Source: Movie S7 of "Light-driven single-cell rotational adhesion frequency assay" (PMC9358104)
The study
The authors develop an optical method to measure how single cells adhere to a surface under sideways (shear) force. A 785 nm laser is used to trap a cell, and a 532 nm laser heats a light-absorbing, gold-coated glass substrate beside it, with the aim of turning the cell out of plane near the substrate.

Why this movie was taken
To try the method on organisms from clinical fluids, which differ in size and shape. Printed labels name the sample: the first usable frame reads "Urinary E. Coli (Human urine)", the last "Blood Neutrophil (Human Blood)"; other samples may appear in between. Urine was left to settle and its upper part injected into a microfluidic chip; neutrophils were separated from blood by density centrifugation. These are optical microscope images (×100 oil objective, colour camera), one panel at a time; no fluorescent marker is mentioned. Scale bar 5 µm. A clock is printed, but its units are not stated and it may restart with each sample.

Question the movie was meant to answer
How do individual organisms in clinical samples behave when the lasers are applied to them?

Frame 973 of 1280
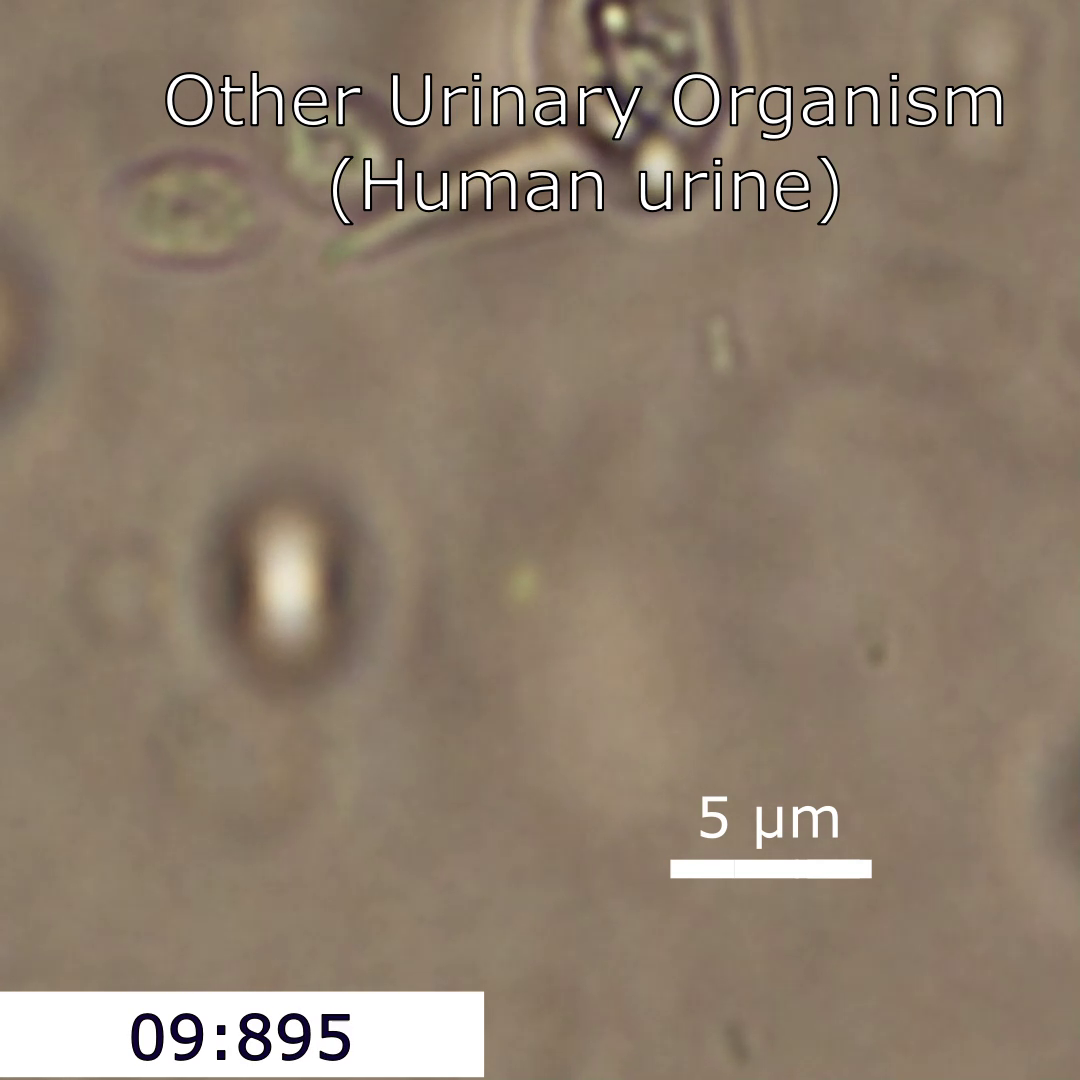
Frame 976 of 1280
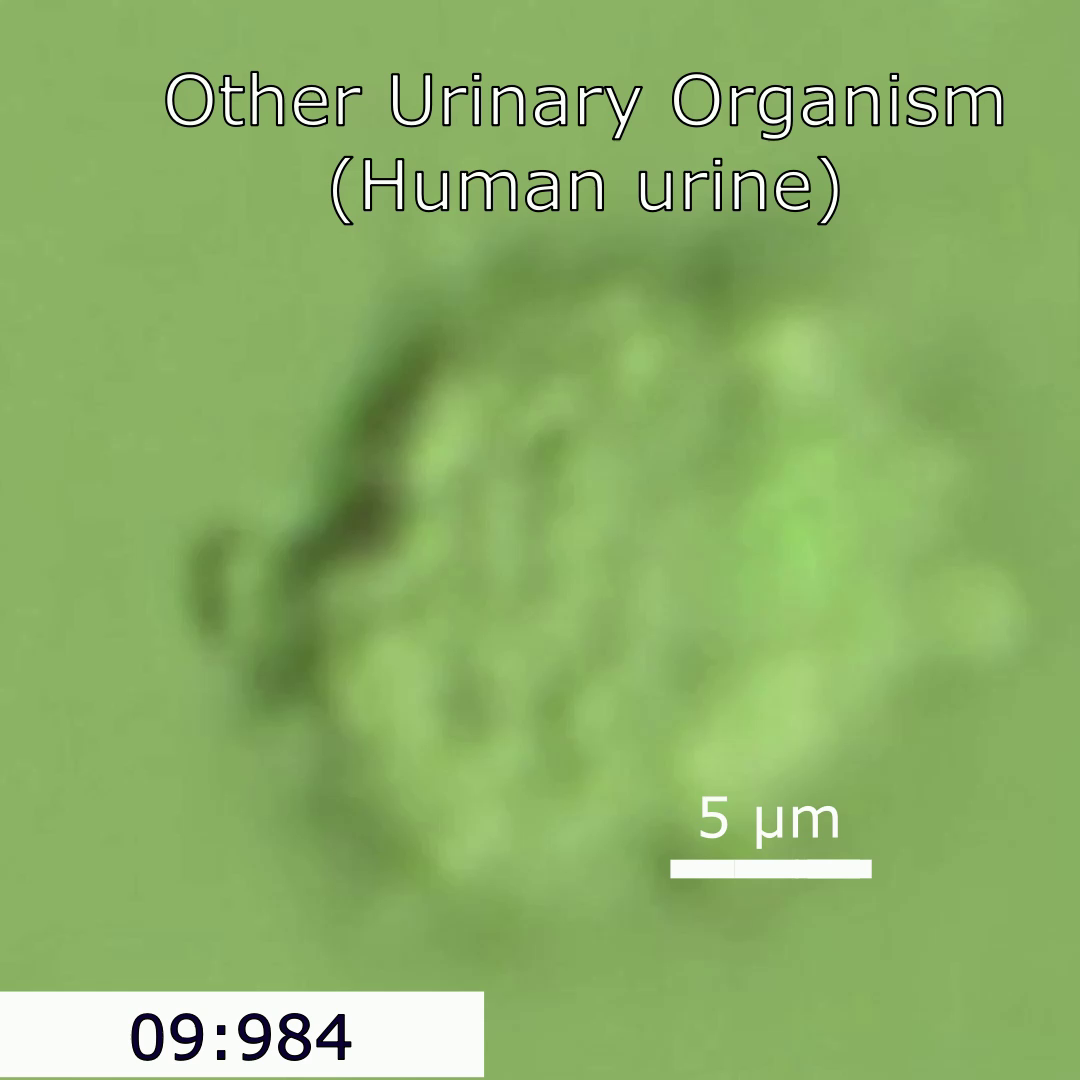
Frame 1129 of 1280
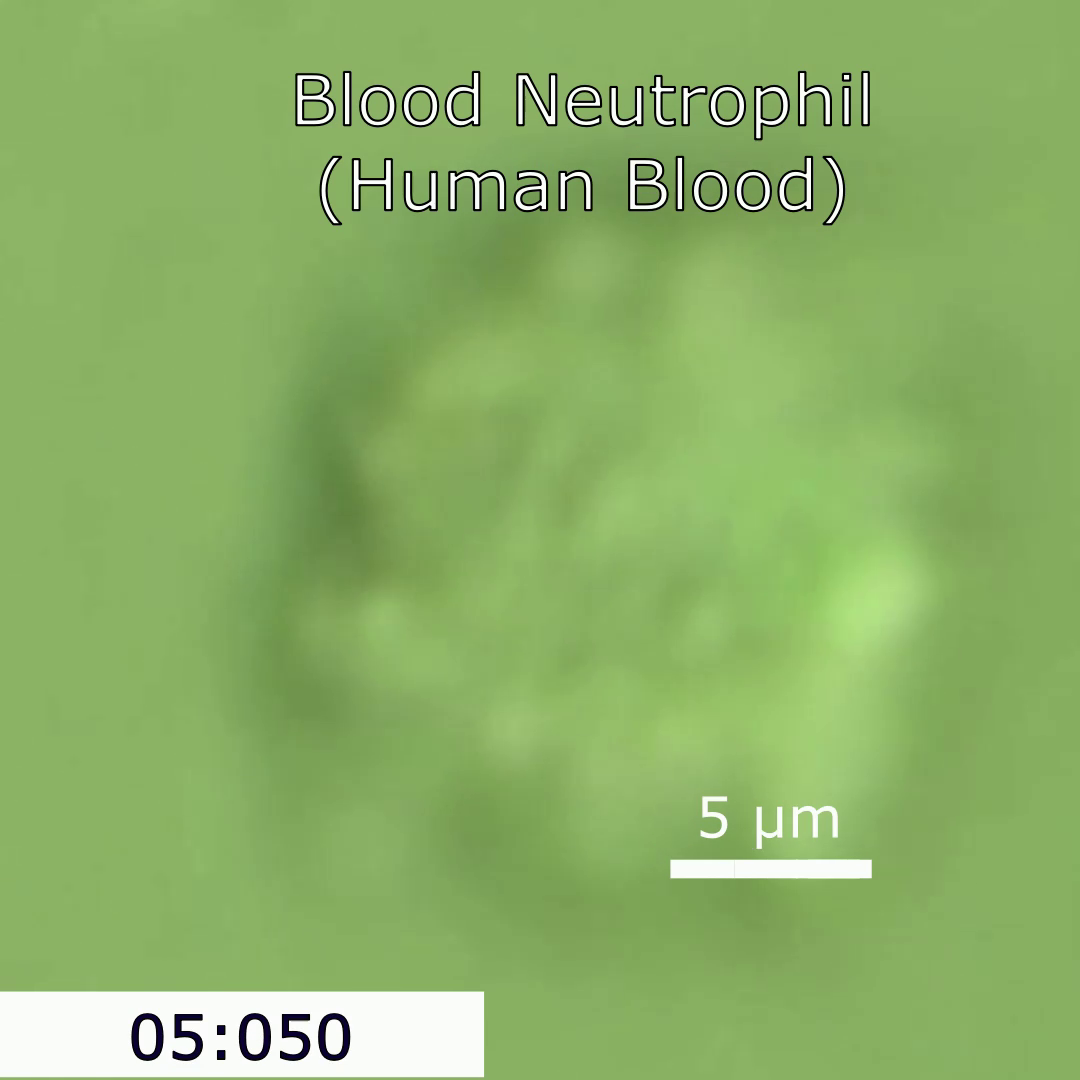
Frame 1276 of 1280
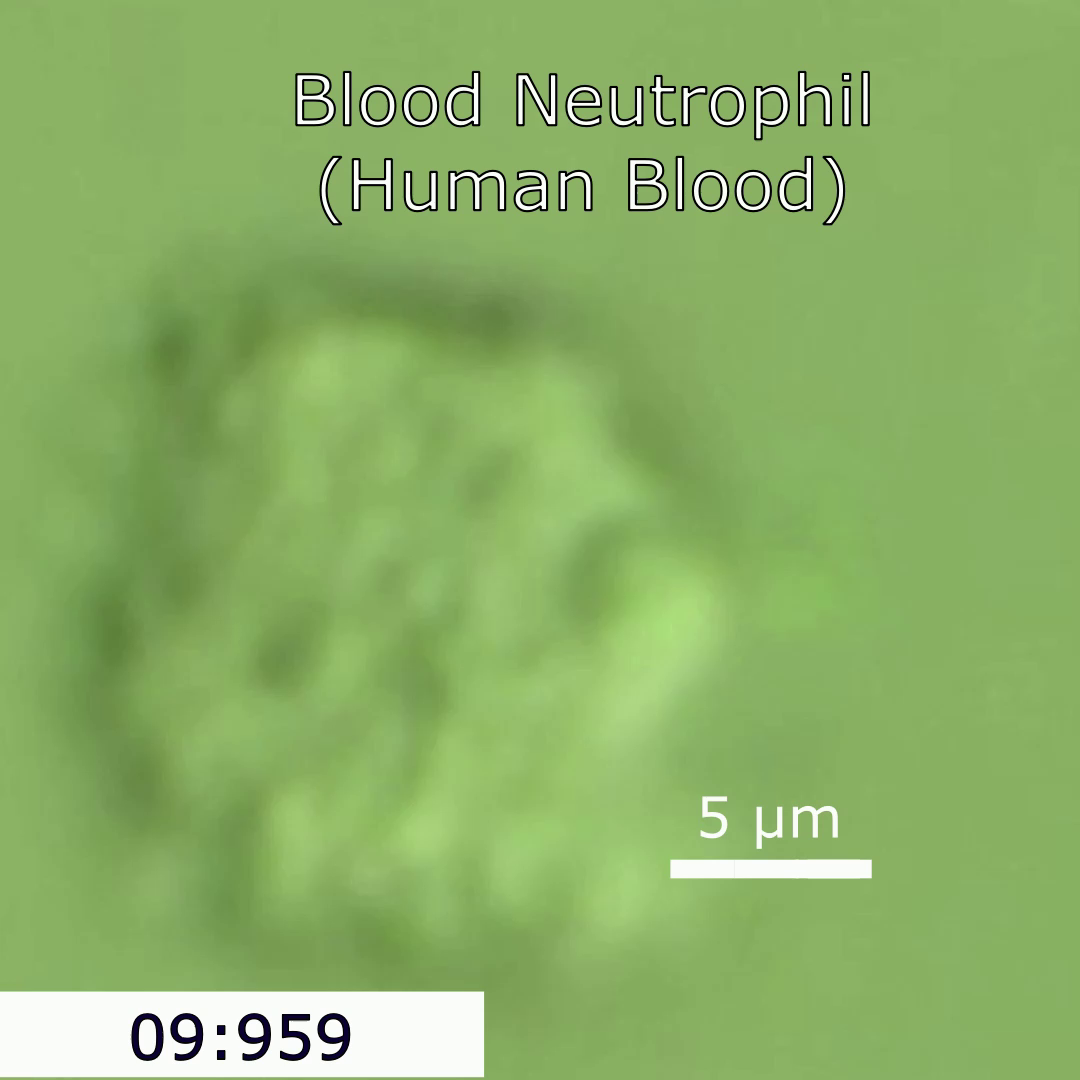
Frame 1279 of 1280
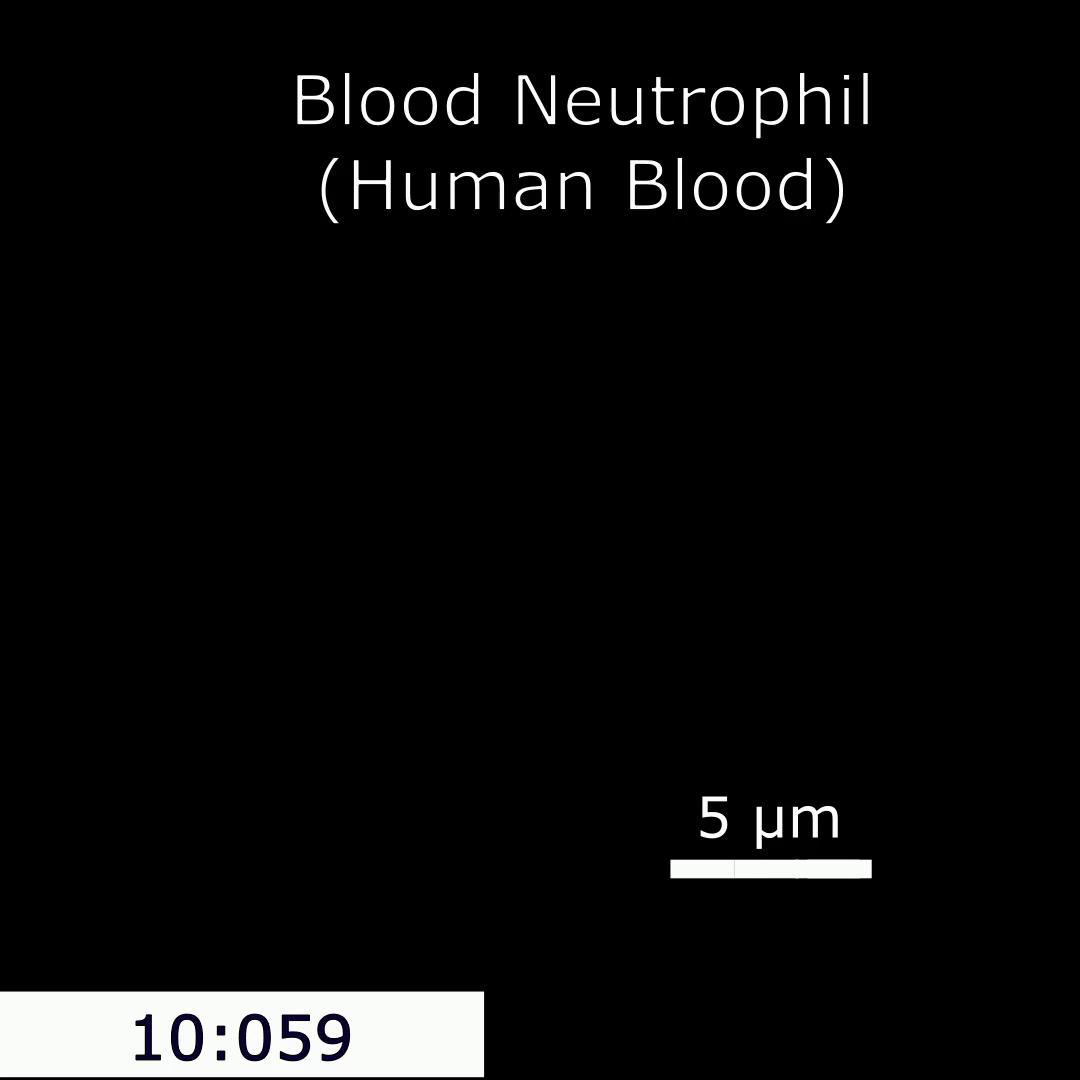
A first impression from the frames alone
The rolling cell stays about 15 µm wide, too large for a round neutrophil if the scale bar is right. Seen: measured against the printed bar, the main body stays about 15 µm wide while its surface features turn over it. An earlier note explained the size by flattening, but a thin disc rolling out of plane should narrow in some views, and this cell does not clearly do so. Established: neutrophils in suspension are usually about 8-10 µm across, so a 15 µm sphere has several times the expected volume. Inference: either the bar was reused on a more enlarged image, which the softer detail would fit, or the cell is swollen, is another leukocyte type, or is a small clump. If the bar is wrong, the neutrophil distances and speeds in the notes are too high by the same factor.

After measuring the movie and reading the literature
Scale bar probably makes one neutrophil look too big
One rolling "neutrophil" measures about 15 micrometres against the printed bar, but its blur, one laser-spot measurement and disagreements among the paper's own bars make an uncorrected enlargement the likelier reason, although no raw calibration was available to prove it.

No test available here can calibrate this panel: there are no raw images, no bead and no cell stain. What follows is a judgement on one cell.

A resting human neutrophil in suspension is usually 8-10 µm across (established). The single cell labelled "Blood Neutrophil" in Movie S7 is rough, carries small projections and rolls beside the laser. Against the printed bar it is about 12.5-16 µm by eye; automatic outlines, which include halo, give medians of 17-18 µm. The reported 15 µm is right as an average. The width is not strictly constant, being about 12.5 by 16 µm near frame 994, but no thin edge-on view appears.

The ruler is doubtful. The bar has the same length in four of four panels, yet this image is much softer: its spectral knee is 0.029 cycles per pixel against 0.064-0.075 in the urine panels. The laser spot is 27-35 pixels wide in ten of ten urine frames, consistent with the stated waist, and 74 pixels in the one measurable neutrophil frame. Elsewhere, three of four bar-carrying movies use 209-229 pixels per 5 µm and one uses 480, for yeast of similar pixel size. Yeast are then about 13 µm long by S1 and 6.5 µm by S6, while the text speaks of a 5 µm cell.

Some measurements go the other way. The enlargement control failed in one of three panels, and 2.5-fold enlarged urine crops stayed sharper than the neutrophil, so some of the softness is focus or a thick cell. The spot was dim and compressed. Near frame 997, Fig. 5a gives 7.0 µm for a horizontal distance that is 10.0 µm in the movie, but a vertical one nearly agrees, 9.8 against 10.6 µm (by hand). That shows uneven resizing of at least one image, not a uniform twofold error. A 2.5-fold correction would make the cell too small.

I put an uncorrected enlargement or stretch at about 65%, a genuinely large leukocyte at 20%, a clump at 9% and a flattened cell at 6%. Chemoattractant swelling is a poor fit: the nearest opened paper, PMC11219036, reports about 15% in volume, whereas 9 to 15 µm needs more than fourfold.

The paper gives no neutrophil diameter that I found. Fig. 5b plots yeast and bacteria only, and the supplement text lists no neutrophil calibration. Nothing biological is new; distances and speeds from this panel are safer in cell diameters.

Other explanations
A. Bar right and the cell really about 15 µm (monocyte, other large or dying leukocyte, swollen neutrophil): about 20%. For: projections and rough surface; no identity stain found in the passages read; the vertical figure-to-movie distance nearly agrees. Against: chemoattractant swelling of neutrophils is about 15% in volume (PMC11219036), about 5% in diameter, whereas 9 to 15 µm needs about 4.6-fold volume (arithmetic). B. Small clump rolling together: about 9%. For: lumpy outline. Against: no lasting cleft seen and the mass appears to turn as one; no nuclei visible to count. C. Flattened cell with surface flow: about 6%. For: width varies from about 12.5 to 16 µm. Against: marks and projections pass round the edge and no thin view was seen; no three-dimensional measurement exists. D. Defocus and halo: not exclusive; probably add 1-2 µm and certainly could inflate knee and spot ratios, which were not separated from focus.

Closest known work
Nearest opened: PMC9358104 (source; passages, figures): same cell in Fig. 5a, size and bar disagreement not discussed. PMC11219036 (opened, passages): volumes of primary human neutrophils, about 15% median swelling after chemoattractant; same cell type, far smaller change. PMC10245588: its preprint, search text only. PMC13729231 (not opened; search text): a correction for bars made wrong by resizing panels; same kind of error, different paper. PMC11078948 (not opened; search text): correction with an incorrect scale bar. Two searches gave no directly usable neutrophil-size paper; 8-10 µm is established knowledge. What is left as new: only that this paper's bars disagree; no new biology.

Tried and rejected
Texture outlines too ragged to time the width; one attempt printed nothing and is not used. Temporal-noise spectra could not separate panels, probably because of compression. Enlargement control failed in the 'other' panel: knees 0.052 and 0.050 at 2 and 2.5-fold. Spot in frames 1270 and 1273 was mixed with cell brightness. S5 knee invalid because plots lie in the window. Yeast-movie spots, 42-59 px, were measured with a different colour signal and brightness, so not used as a ruler. The figure file was unavailable to scripts, so figure comparisons are by hand. For the 'Others' panel of Fig. 5a a hand reading gave distances about 17% larger than in movie frame 742 by the respective bars, the opposite direction to the neutrophil: bars vary, not always towards oversizing in the movie.

